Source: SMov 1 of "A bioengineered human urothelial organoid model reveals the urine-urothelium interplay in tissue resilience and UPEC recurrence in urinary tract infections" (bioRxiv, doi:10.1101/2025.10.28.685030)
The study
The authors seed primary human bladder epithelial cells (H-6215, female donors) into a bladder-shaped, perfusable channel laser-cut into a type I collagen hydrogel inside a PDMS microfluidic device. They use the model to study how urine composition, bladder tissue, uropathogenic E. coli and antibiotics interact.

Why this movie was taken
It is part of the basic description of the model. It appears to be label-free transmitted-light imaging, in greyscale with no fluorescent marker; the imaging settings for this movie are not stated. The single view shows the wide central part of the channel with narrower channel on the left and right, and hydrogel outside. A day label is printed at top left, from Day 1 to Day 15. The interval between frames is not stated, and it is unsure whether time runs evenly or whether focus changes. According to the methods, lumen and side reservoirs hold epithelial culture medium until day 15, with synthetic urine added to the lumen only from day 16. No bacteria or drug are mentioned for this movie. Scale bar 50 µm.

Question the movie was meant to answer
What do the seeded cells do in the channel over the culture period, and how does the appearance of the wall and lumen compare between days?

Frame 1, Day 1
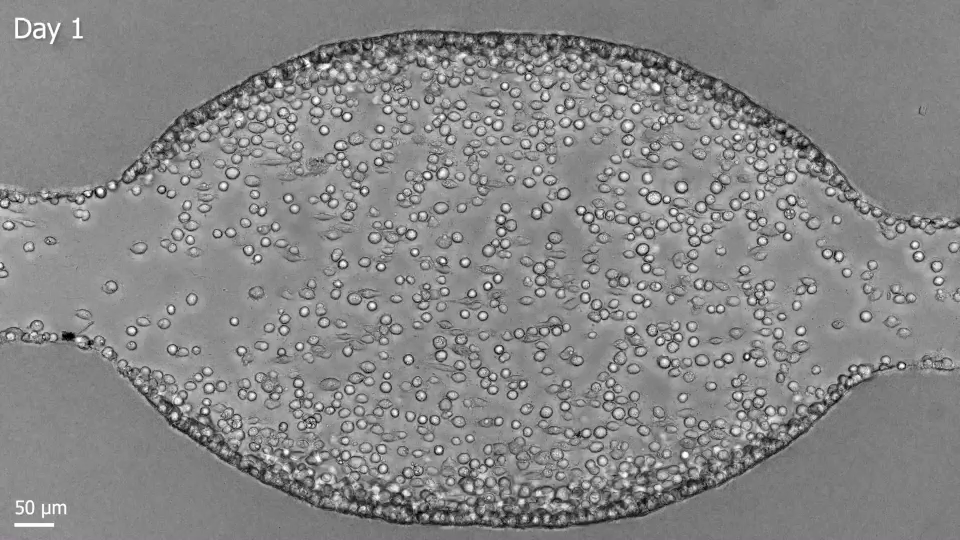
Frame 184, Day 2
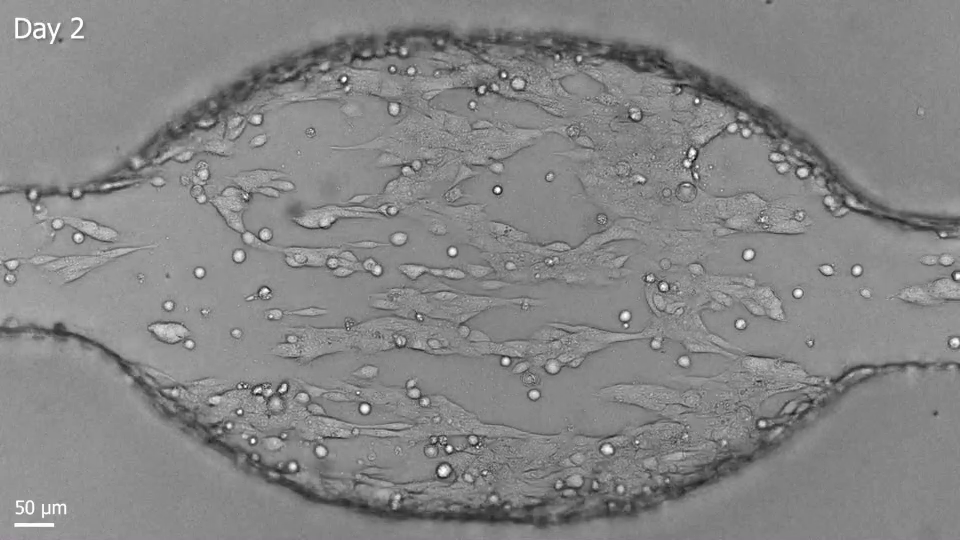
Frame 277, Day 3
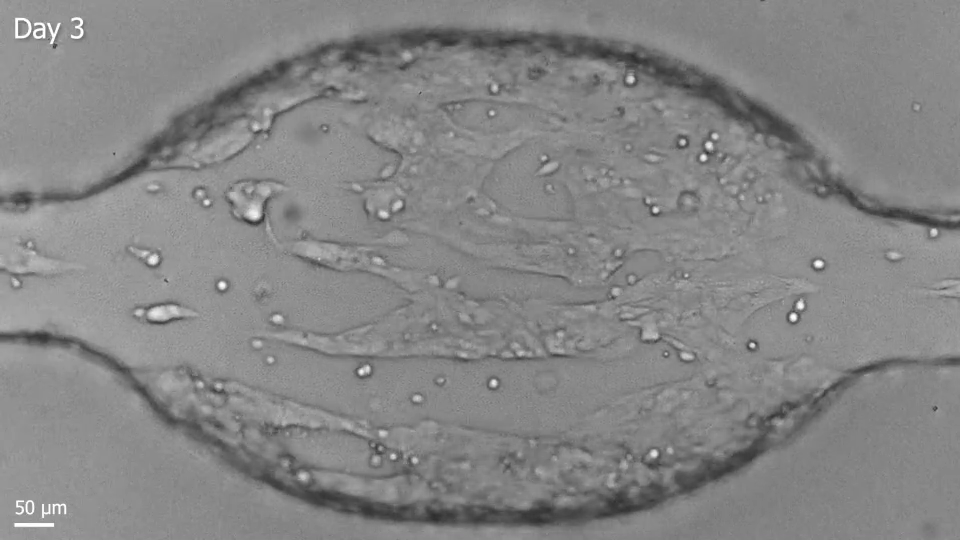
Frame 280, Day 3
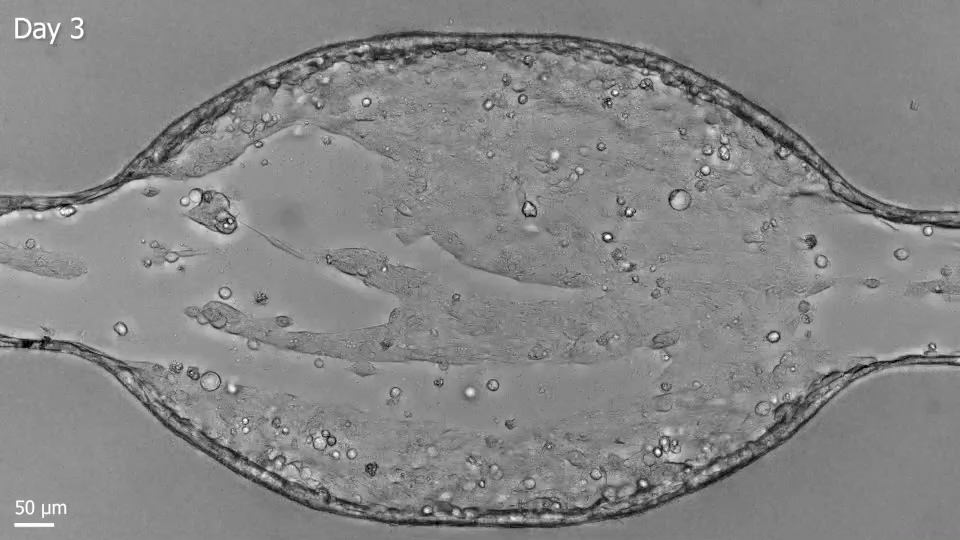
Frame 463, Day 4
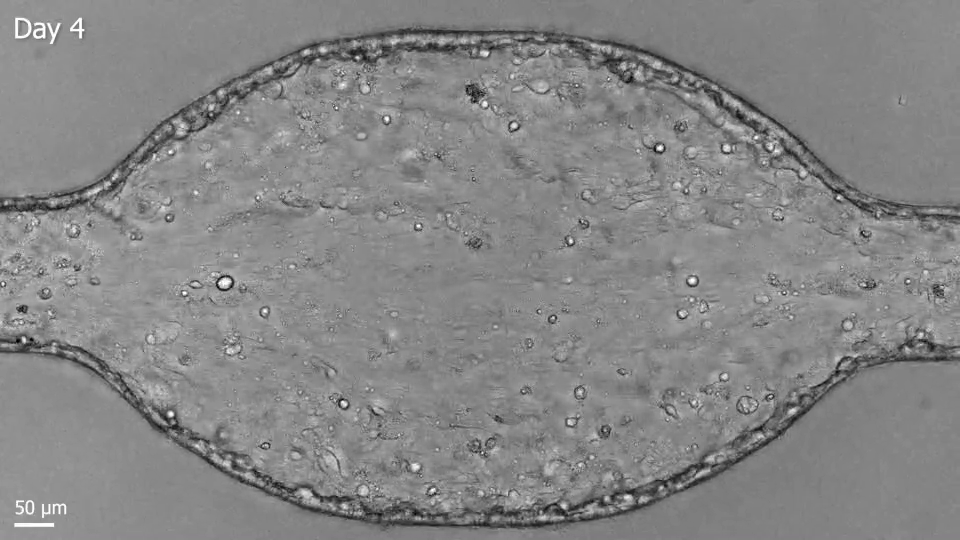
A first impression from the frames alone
The cell layer first gathers and exposes collagen, then reverses and covers it. Frames: cells are spread fairly evenly on Day 1. From frame 84 to 277 they gather into islands with smooth concave edges, and cell-free areas become larger and cleaner. From frame 280 to 416 the same sheets advance and remove almost all bare areas. Established knowledge: active-wetting models describe spreading as a balance of cell-substrate traction and cell-cell contractility. Inference: the culture may pass from a cohesion-dominated state to a spreading state as cells increase, matrix is deposited or medium is changed. The switch roughly coincides with a probable recording interruption, so handling or feeding could be the trigger. Loss of unattached cells may also exaggerate the early exposure.

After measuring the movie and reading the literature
Seeded bladder cells clump, then fill the floor
In one device filmed once, scattered human bladder cells in a collagen channel rearrange over the first labelled days into smooth-edged sheets separated by bare patches, and those sheets then cover nearly all of the visible floor by labelled Day 4.

In this single device, filmed once, the strongest result is the later filling of the floor. Attached-cell cover rises between frames 286 and 406 in 5 of 5 texture settings, at nearly constant wall sharpness, and in a trained classifier from 0.66 to 0.85 by frame 436. Nuclear counts, feeding times, force measurements and replicate devices, needed to say why, are all missing.

Before that, seeded round cells attach and elongate, then rearrange into sheets with smooth concave edges and strands. Of three gaps followed in kymographs, two widen and one stays about constant. Mean distance from bare floor to attached cells rises from 4.9 to 10.1 pixels between frames 46 and 226. However, the largest gap does not grow steadily, and large attached pieces increase from 6 to about 14 rather than merging into fewer before the cut. Thus the network breaks into smoother islands; large-scale merging comes later.

Whether collagen is truly exposed is unsettled. Five of 5 texture settings and the classifier show less cover at frame 136 than 76, and mask erosion does not remove it. Cover is then near level to 256 in 4 of 5 settings. But by-eye calls at 48 shuffled points give 25, 24 and 24 bare points at frames 76, 166 and 226, with 11 lost and 12 gained. That sample cannot exclude a fall of 10-15 percentage points. The fall, if real, is early and mostly over by frame 136, not continuous to 277.

The reversal itself is not directly recorded. Frames 277-280 contain an abrupt cut with refocusing, debris and changed tissue. Day labels run at 120 frames per day straight across it, so the missing time is unknown. Bare points fall from 24 to 14 of 48 across it. One hole appears smaller just before the cut, but that rests on the blurriest frame; only its advancing lower edge is independently seen. Handling or feeding therefore remains a live trigger.

The best explanation is ordinary monolayer assembly: attached cells gather, round cells decline, and sheets spread and merge. The driver is inference. An active-wetting transition is possible, as in related work and theory, but retraction and spreading by themselves do not identify it.

The source does not describe this sequence. Fig. S1E draws a monolayer at day 1; Fig. 1I shows only a falling barrier leak. Neither other movie covers seeding. What remains is a practical note: here, the visible floor was not closed until about labelled Day 4.

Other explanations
1) Active wetting switch from contraction to spreading (about 8%). For: concave smooth edges, strands, an early fall in texture-measured cover, later advance; theory allows retraction or expansion depending on size. Against: cover is about level from 136 to 256 in 4 of 5 settings, and no force, junction or perturbation test exists. Smooth edges are not specific.
2) Feeding or handling at the cut triggered the advance (about 12% as main cause). For: cut, refocus and transient debris coincide at 280, and much of the fill occurs across the cut (14 of 24 bare points filled). Against: one edge of the oval hole advances before the cut and filling continues for over 100 frames. I cannot exclude it; the pre-cut evidence is one hole.
3) Loss of loosely attached cells opened the gaps (about 8% alone; likely contributes). For: round-cell area falls, and the early fall in cover coincides with it. Against: gap edges themselves move in two of three followed gaps.
4) Focus or codec artefact explains everything (about 2%). Against: filling at constant sharpness, persistent landmarks, early fall survives equalising blur. It does explain erratic values at 241-277.

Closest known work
Nearest opened: PMC11378474 (passages), a review reporting Perez-Gonzalez et al.: MDA-MB-231 monolayers with inducible E-cadherin on a collagen-coated substrate wet within 24 h and de-wet over the next 36 h. Same: epithelial sheets spreading and retracting on collagen. Differs: opposite order, cancer line, controlled cadherin. PMC8786814 (opened, passages): theory in which critical size decides contraction or expansion and, on a stiffness gradient, a cluster can contract then expand. Same: possible order. Differs: single cluster model; no gradient is known here. Abstracts only: PMC9943890, freely expanding T84 colonies; PMC9440090, cells seeded in ECM-embedded channels forming a monolayer. The original wetting paper was not opened. What is left as new: only this description in primary urothelial cells in one collagen channel; no such time-lapse was found in ten title-and-abstract searches.

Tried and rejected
Simple local-texture threshold: round cells inflated early cover and flat late cells were missed. First random-forest run returned nothing; the reduced run misfires at keyframes, so I sampled one frame phase. Erosion by 1-4 px keeps the early fall (0.56 to 0.44 at 4 px, frames 76-256), against the halo explanation. Automatic oval-hole areas are erratic. Rates per hour rejected: labels look frame-based and the cut is of unknown length. My claim of early hole closure was narrowed to one edge of one hole. The claim that cover stays constant was withdrawn: the point count is too small to exclude a modest fall.

